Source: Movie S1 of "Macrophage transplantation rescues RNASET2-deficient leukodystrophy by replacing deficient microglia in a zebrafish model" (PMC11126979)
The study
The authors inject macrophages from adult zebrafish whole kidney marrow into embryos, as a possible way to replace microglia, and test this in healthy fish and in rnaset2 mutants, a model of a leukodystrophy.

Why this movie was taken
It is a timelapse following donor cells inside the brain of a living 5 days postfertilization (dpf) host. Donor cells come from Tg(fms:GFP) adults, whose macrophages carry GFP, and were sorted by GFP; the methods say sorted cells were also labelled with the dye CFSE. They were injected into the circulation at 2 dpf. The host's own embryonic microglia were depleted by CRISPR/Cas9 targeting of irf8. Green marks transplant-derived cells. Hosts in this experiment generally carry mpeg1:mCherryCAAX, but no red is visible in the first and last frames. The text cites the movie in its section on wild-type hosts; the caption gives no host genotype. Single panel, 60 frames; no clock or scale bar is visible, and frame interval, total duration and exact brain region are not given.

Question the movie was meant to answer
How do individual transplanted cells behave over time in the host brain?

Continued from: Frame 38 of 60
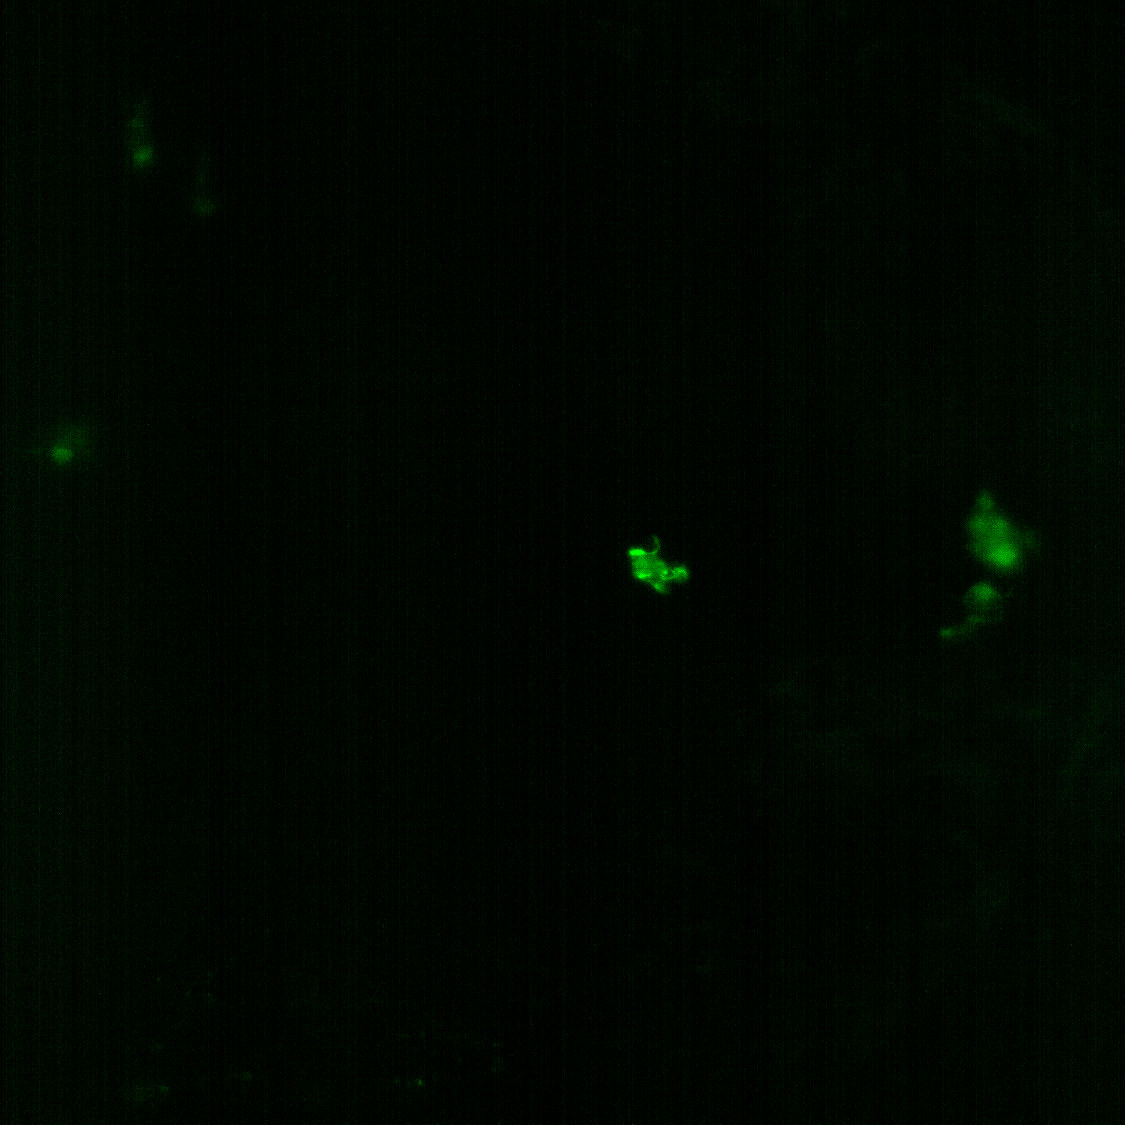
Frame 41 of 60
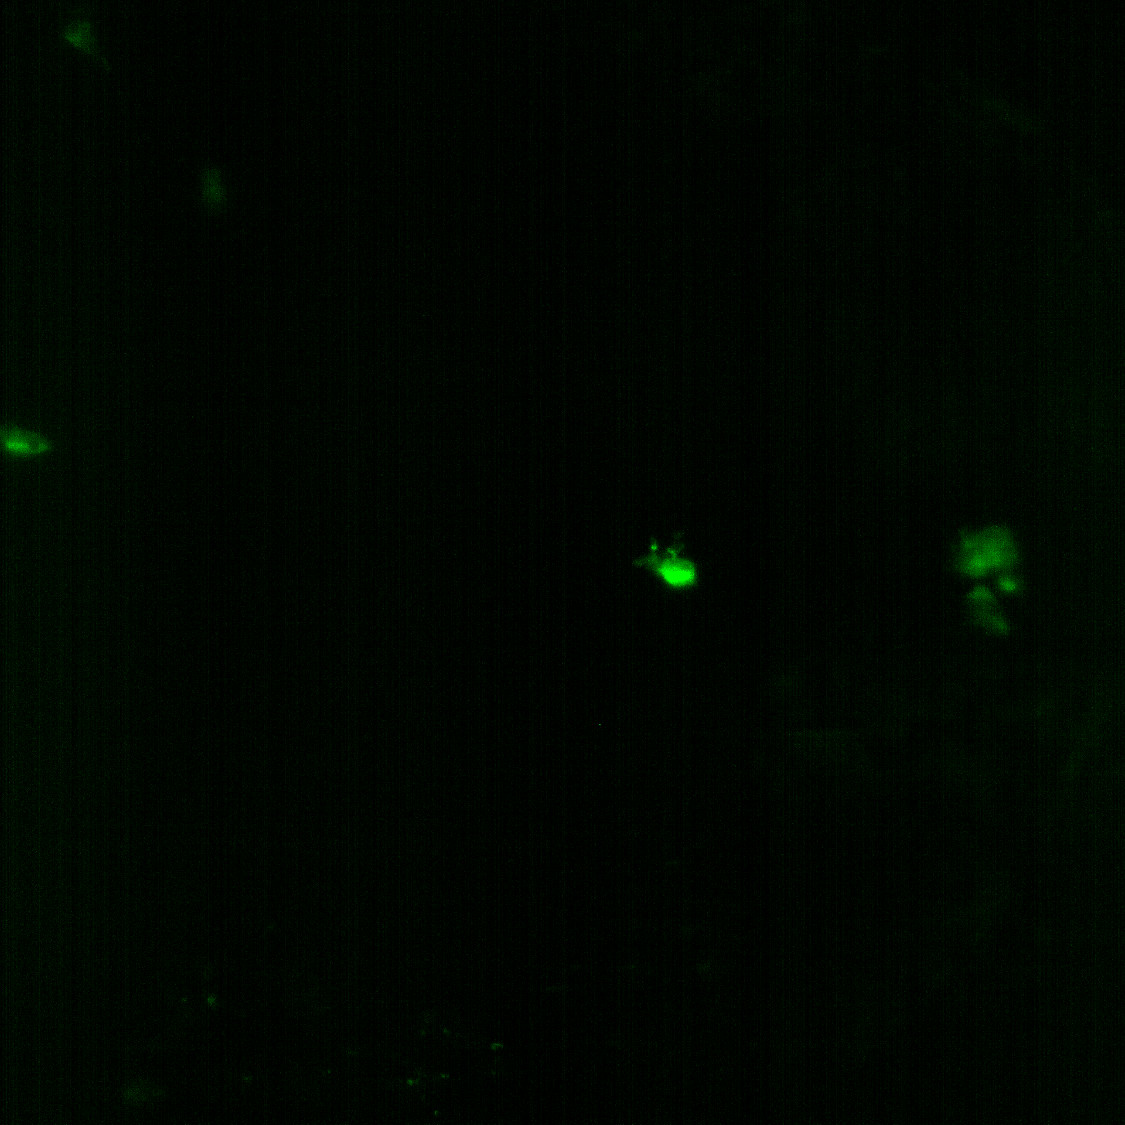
The two presumed daughters keep travelling apart while the other donor cells reshape nearly in place, so the division, if it was one, now spreads donor cells through the imaged tissue. The daughter near the upper cell advances more than a body width in each of frames 39 and 40, behind a forked front, then about half as far into frame 41, when it has a broad front and thin tail. It covers several body widths in successive steps without the compact cell's long pauses. Its partner sends a thin process outward in frame 39, fills it by frame 40, then slides to the field's edge: reach, then translocation.

The compact cell draws in its arms and by frame 41 packs its cytoplasm into a bright, rounded lobe, leaving thin, beaded processes all on the opposite side. It may be polarising away from them; with arms still out, mitotic rounding is unproven.

The fringed cell drops its forward knob and edges back toward the sheet, and a small bright body appears between them, probably a lobe with an unresolved neck. The sheet replaces its bent process with one on another side, again supporting a separate cell.

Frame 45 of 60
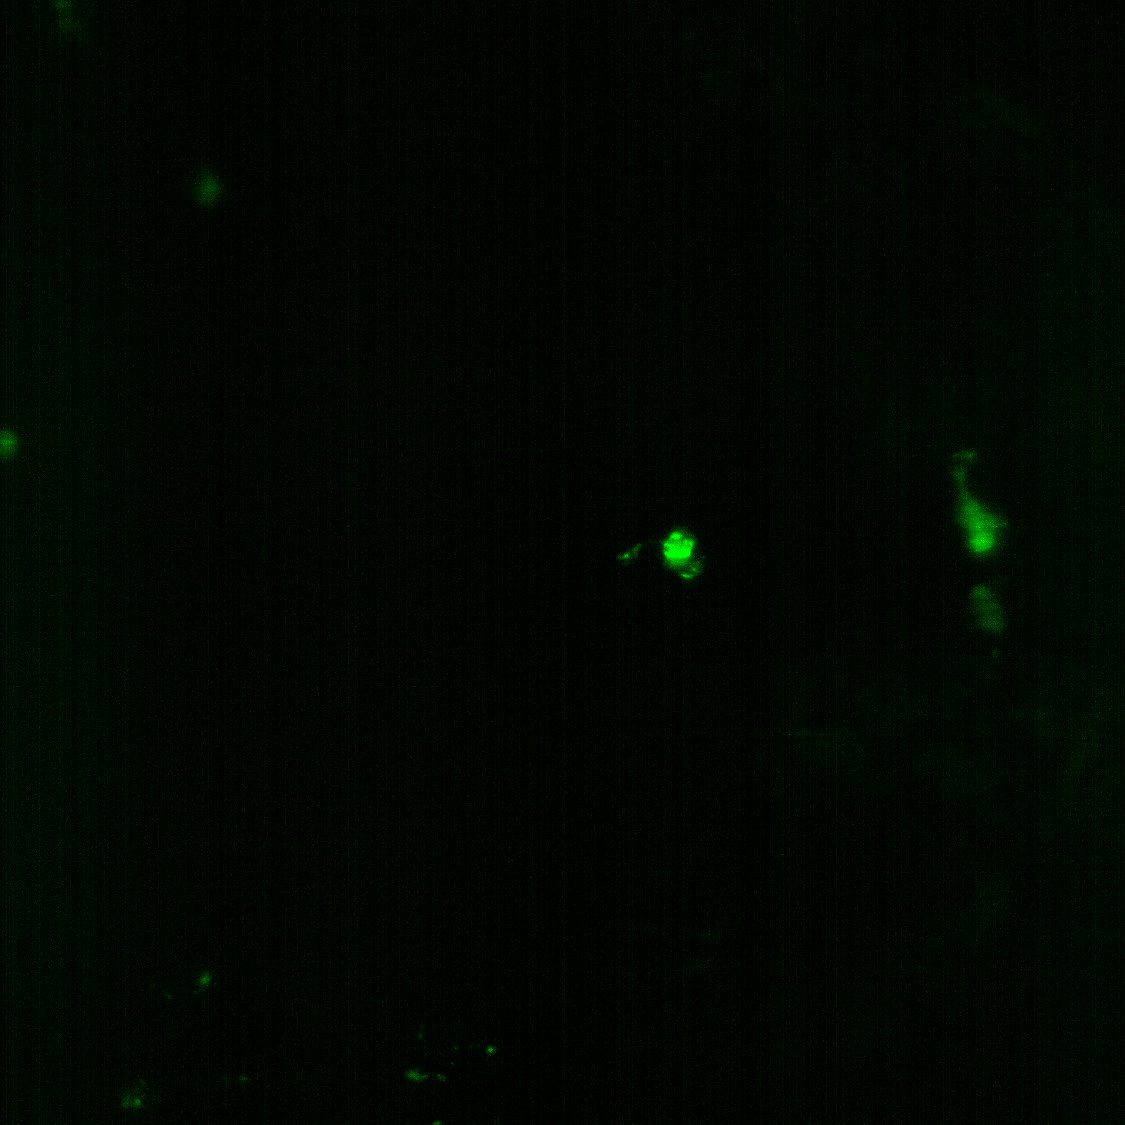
The donor cells keep surveying, but two break their recent pattern. The fringed cell reverses direction: it contacts or overlaps the sheet in frame 42 as the small lobe between them merges into its body, then puts out a faint process on the far side in frame 43. By frame 44 a gap has opened, and by frame 45 the cell is elongated, with a long, fork-tipped process in front and bright cytoplasm at the rear. The body has moved only slightly. The sheet holds its place, further supporting a separate cell. Contact repulsion is possible, but this could be ordinary repolarisation.

The compact cell does not polarise away from its arms, as I suggested. It cycles through a thick process, a conical body and side arms, then a thin, bright-tipped process on another flank, while its body edges back toward the old arms. No division follows.

Both presumed daughters nearly hold position until frame 43, so they too travel in bouts. They then slide against the field's edge, where each is partly cut off but still visible at frame 45.

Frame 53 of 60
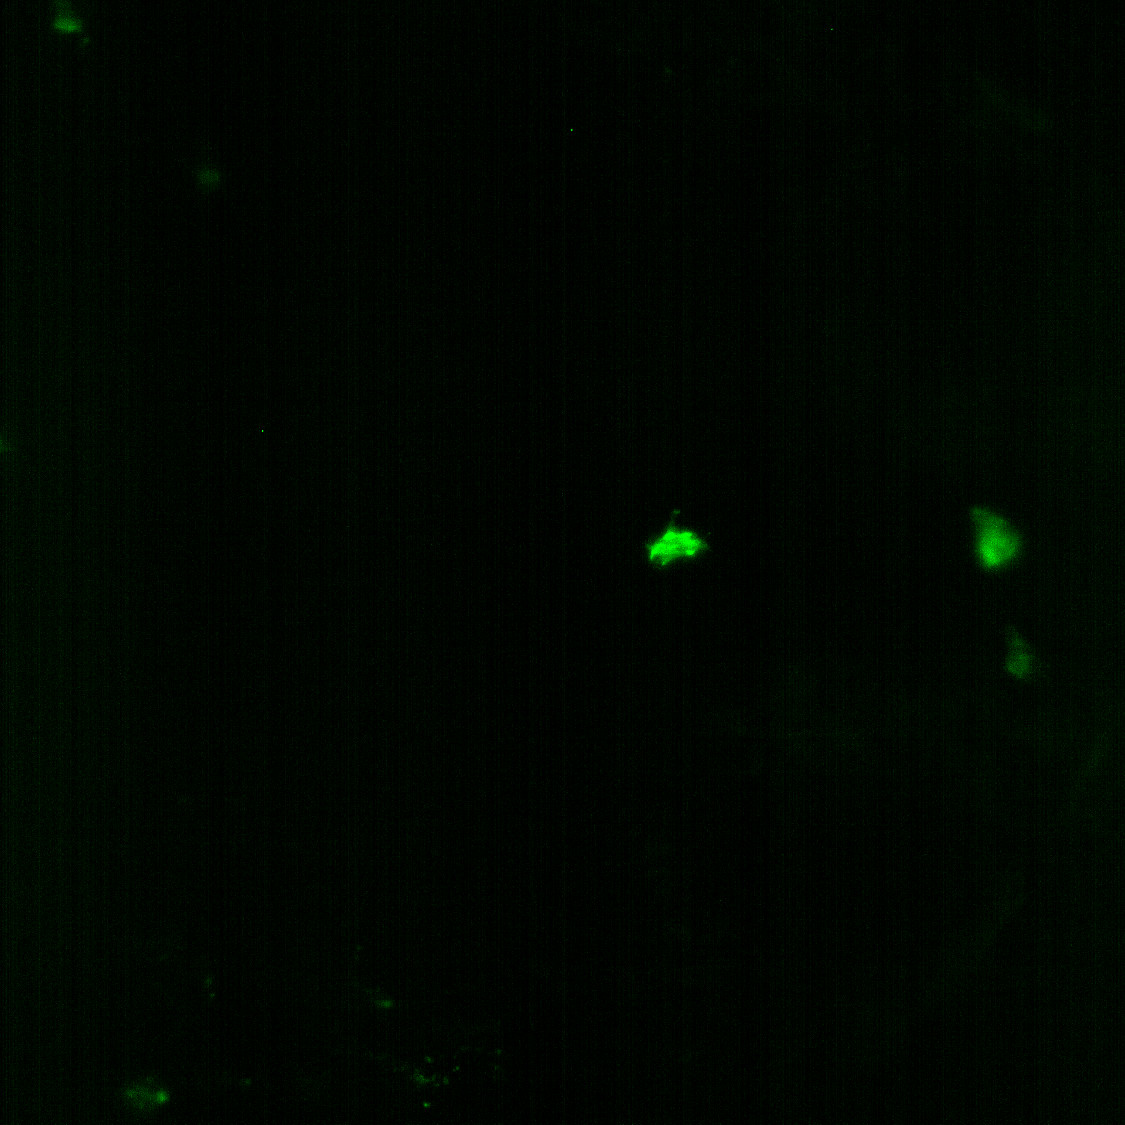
The sheet-like cell now migrates on its own, which strongly supports a separate donor cell and not a fragment trailing from the fringed cell. Its body holds position through frame 48, but by frame 47 a thin, curved process already reaches away from the fringed cell. The tip stays at about the same place while the process thickens in frames 49 and 50 and the rear stays bright. In frame 51 both ends show and the middle is faint, and by frame 52 the body occupies the site of the tip, about a body length away, with little visible left behind. This repeats the slow reach and fast rear release seen in other cells, probably with the tip anchored and cytoplasm driven forward by rear contraction.

The fringed cell does not follow its long, forked process. It withdraws it by frame 48 and broadens nearly in place, so its earlier reversal was mostly a probe. Contact repulsion therefore looks less likely for this cell, although the gap widens as the sheet-like cell leaves.

The compact cell loses its bright-tipped process, elongates, and tries arms on the opposite side in frames 49 and 50 before gathering in again, its body barely displaced: surveying continues.

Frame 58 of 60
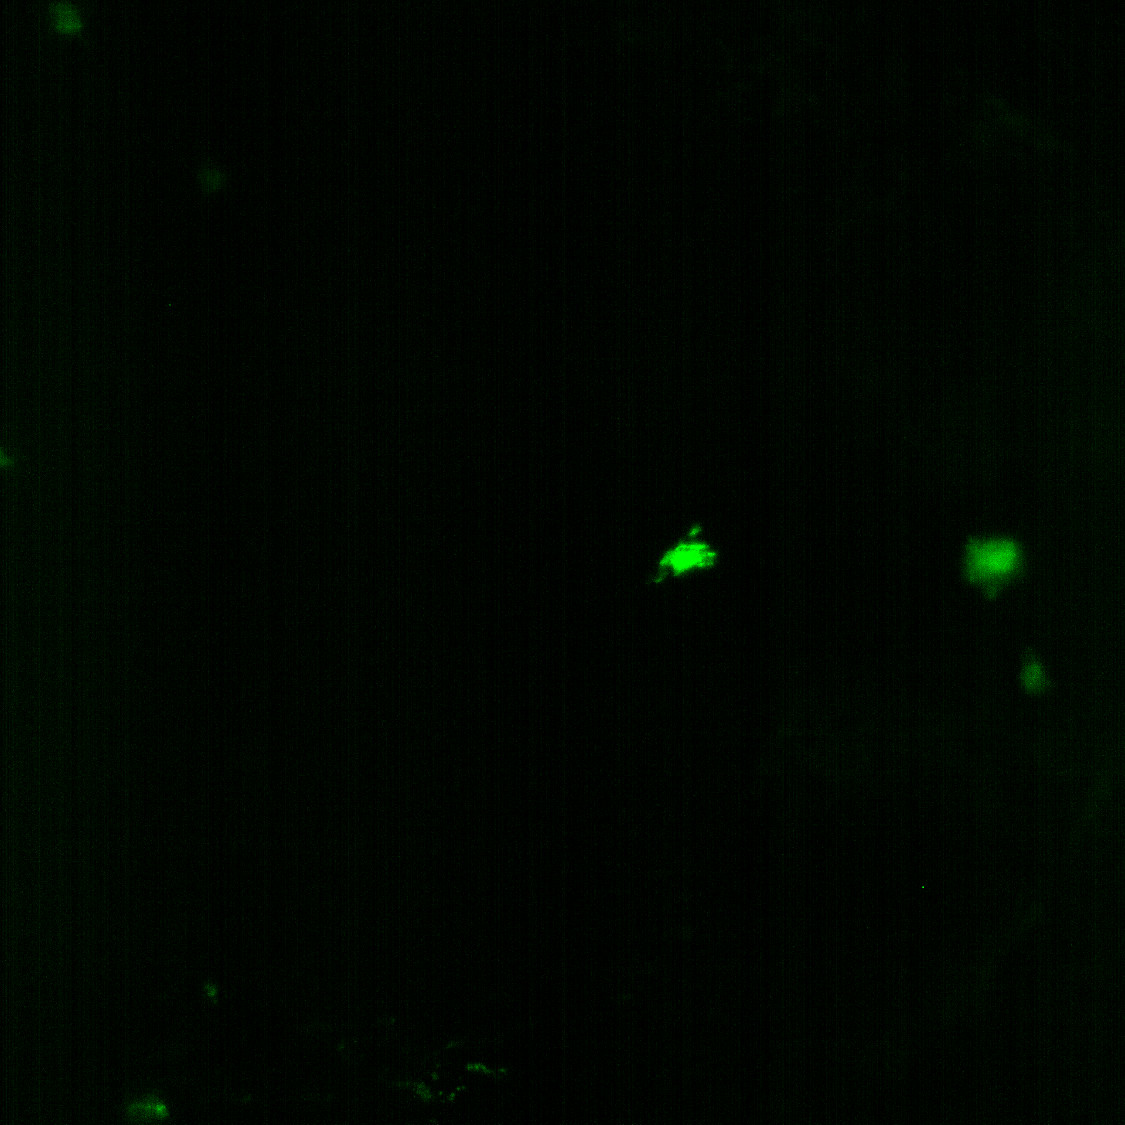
The donor cells are back to surveying from nearly fixed sites, so travel here comes in bouts rather than continuously. The isolated compact cell turns its arms over within single intervals. A knob-tipped arm present only in frame 54 gives way to a hooked process on the opposite flank, then to short projections all round in frame 56. By frame 58 it holds thin, beaded arms at both ends. Its body moves little more than the shared drift, and no arm captures visible cargo.

The broad cell of the nearby pair, probably the fringed cell, rounds up and tries one flank after another, ending with a blunt lobe toward its neighbour. That smaller neighbour, probably the sheet-like cell, withdraws its tapered end and stays rounded through frame 56, then regrows a short tip. Most of its small displacement matches the shift its neighbours share, so its migration has paused. Its brief rounding led to no division, a reminder that rounding alone was weak evidence of mitosis for the tapering cell.

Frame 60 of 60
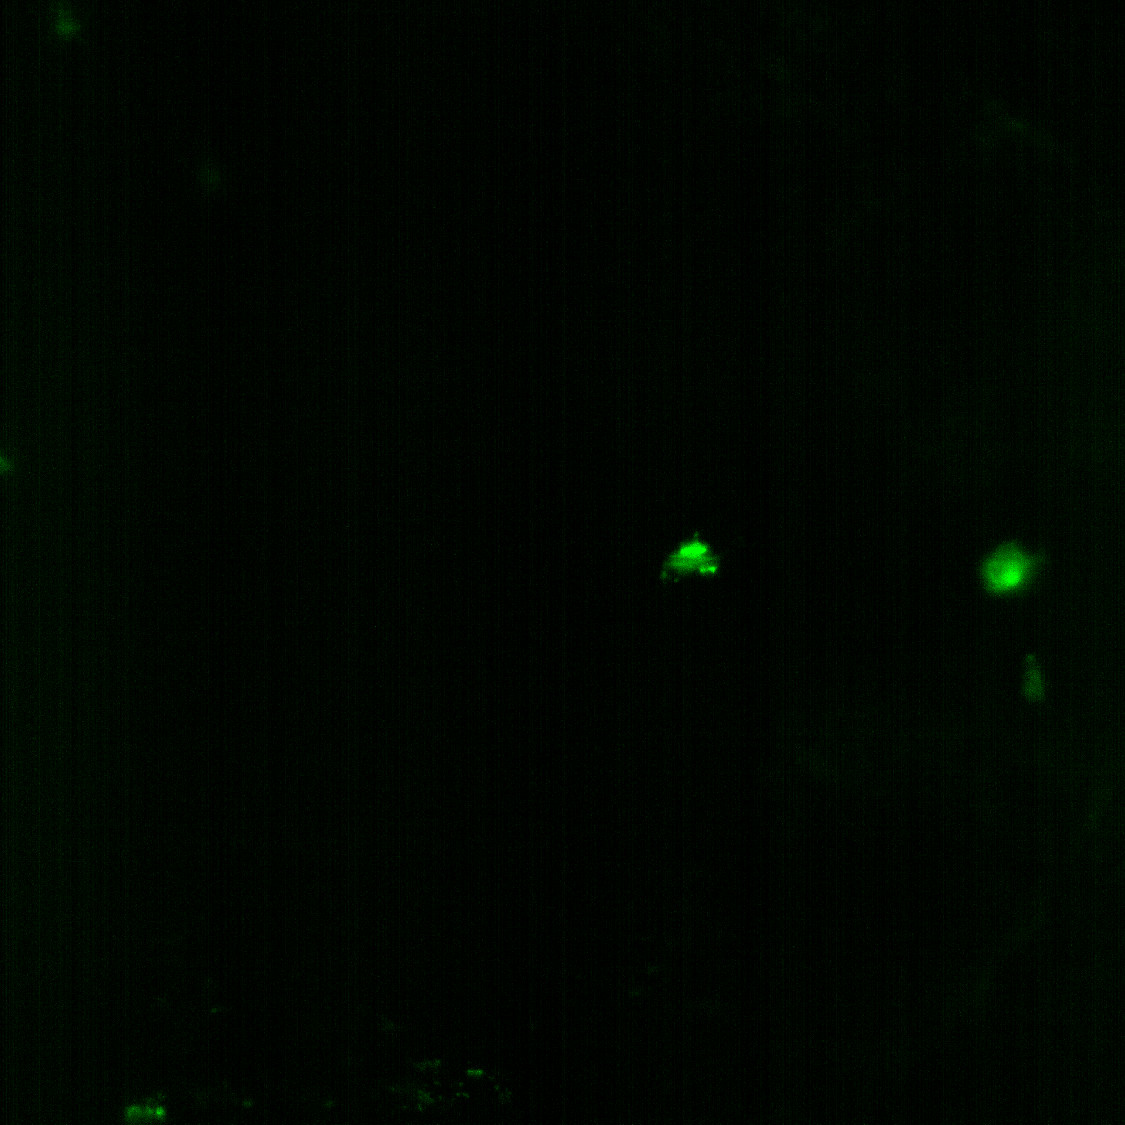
The donor cells end the movie still surveying from nearly fixed sites. The compact cell replaces its two-ended arms with a thin, bright-tipped process in frame 59, while its body flattens into a bar. By frame 60 it has mostly withdrawn that process, and its brightest cytoplasm is gathered on the same side, with beaded remnants opposite. Rapid actin turnover probably drives this. The dim gap across the body could be a vacuole, a fold or movement during the scan; no cargo is visible.

The broad cell's lobe toward its neighbour thins into a process, then disappears as the cell rounds up and a faint projection appears on the opposite flank. Its body shifts only about a quarter of its width, so the lobe was another probe. The smaller neighbour lengthens slightly in place.

Overall, the movie shows donor cells alternating between probing and bouts of migration. One division is possible, but engulfment and microglial identity remain unproven.

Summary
Adult kidney-marrow macrophages survive as motile, branching cells in a larval brain depleted of its own microglia, where they alternate between local probing and short bouts of migration. Times are frame numbers, because the interval is unknown. Through frame 16, cells extend and withdraw processes from nearly fixed bodies, probably by actin assembly at tips and actomyosin contraction during retraction.

Travel follows in bouts: the tapering cell by frame 22, the compact cell in frames 23–24, 30–31 and 36–39, the fringed cell by frame 36, and the sheet-like cell by frame 52. Often a process reaches out, cytoplasm fills it, and the rear releases quickly. Many long processes are withdrawn unused. Cells act at different times, which argues against a single shared cue.

The tapering cell rounds up by frame 29 and gives two bodies by frame 33, possibly by division. These travel several body widths apart to the field's edge by frames 41–45, where faint signals remain at frame 60. The compact cell and the nearby pair end the movie surveying.

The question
The movie answers this partly. It clearly shows that individual donor cells remain active, reshape their processes continually (frames 1–16 and 53–60) and sometimes move their bodies (frames 16–22, 23–24, 29–31, 33–41 and 49–52). The probing resembles that of microglia in normal zebrafish larvae, whose processes move constantly while their bodies stay almost immobile (PMC6855094). The bouts of travel go beyond that description and may reflect newly arrived cells or an unfilled niche.

It suggests proliferation once (frames 29–34), but without a nuclear marker two overlapping cells could look the same. It shows no convincing engulfment, since looped processes and dark, rimmed spaces never held visible cargo. It cannot establish microglial identity, speed, long-term persistence or whether host genotype matters. In mice, bone-marrow-derived brain macrophages take on branched shapes yet remain molecularly distinct from host microglia (PMC6284018), so shape alone is not enough. Identities are less certain where cells overlap, dim or reach the field's edge.

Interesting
1. The tapering cell's possible division (frames 29–34) could mean that few engrafted cells can expand to fill an empty niche. Lasting rounding, then two bodies of near-equal brightness, favours it; but the signal fell before the split, and the two bodies together held only a third of it, so a depth change was also under way. Confidence is low to moderate. Donor cells with a nuclear histone marker, plus EdU or phospho-histone H3 staining, would test it.

2. The compact cell's fastest move (frames 28–31) ignores its longest process and ends where a thin arm had probed in frame 28, an arm not visible in frame 29. Brief probing may find a usable path or adhesion, so process length alone does not choose direction. I am confident of the sequence, not the mechanism. F-actin and nuclear reporters with fast volumetric imaging, plus myosin inhibition, would test it.

3. The fringed and sheet-like cells touch or overlap around frame 42, show a gap by frame 44 and are well apart by frame 52. This could reflect spacing by contact repulsion, as proposed for mouse retinal microglia (PMC8608893), but confidence is low: the fringed cell's reversal was mostly a probe, and contact in depth is unproven. Many three-dimensional encounters, compared with randomised tracks, would test it.

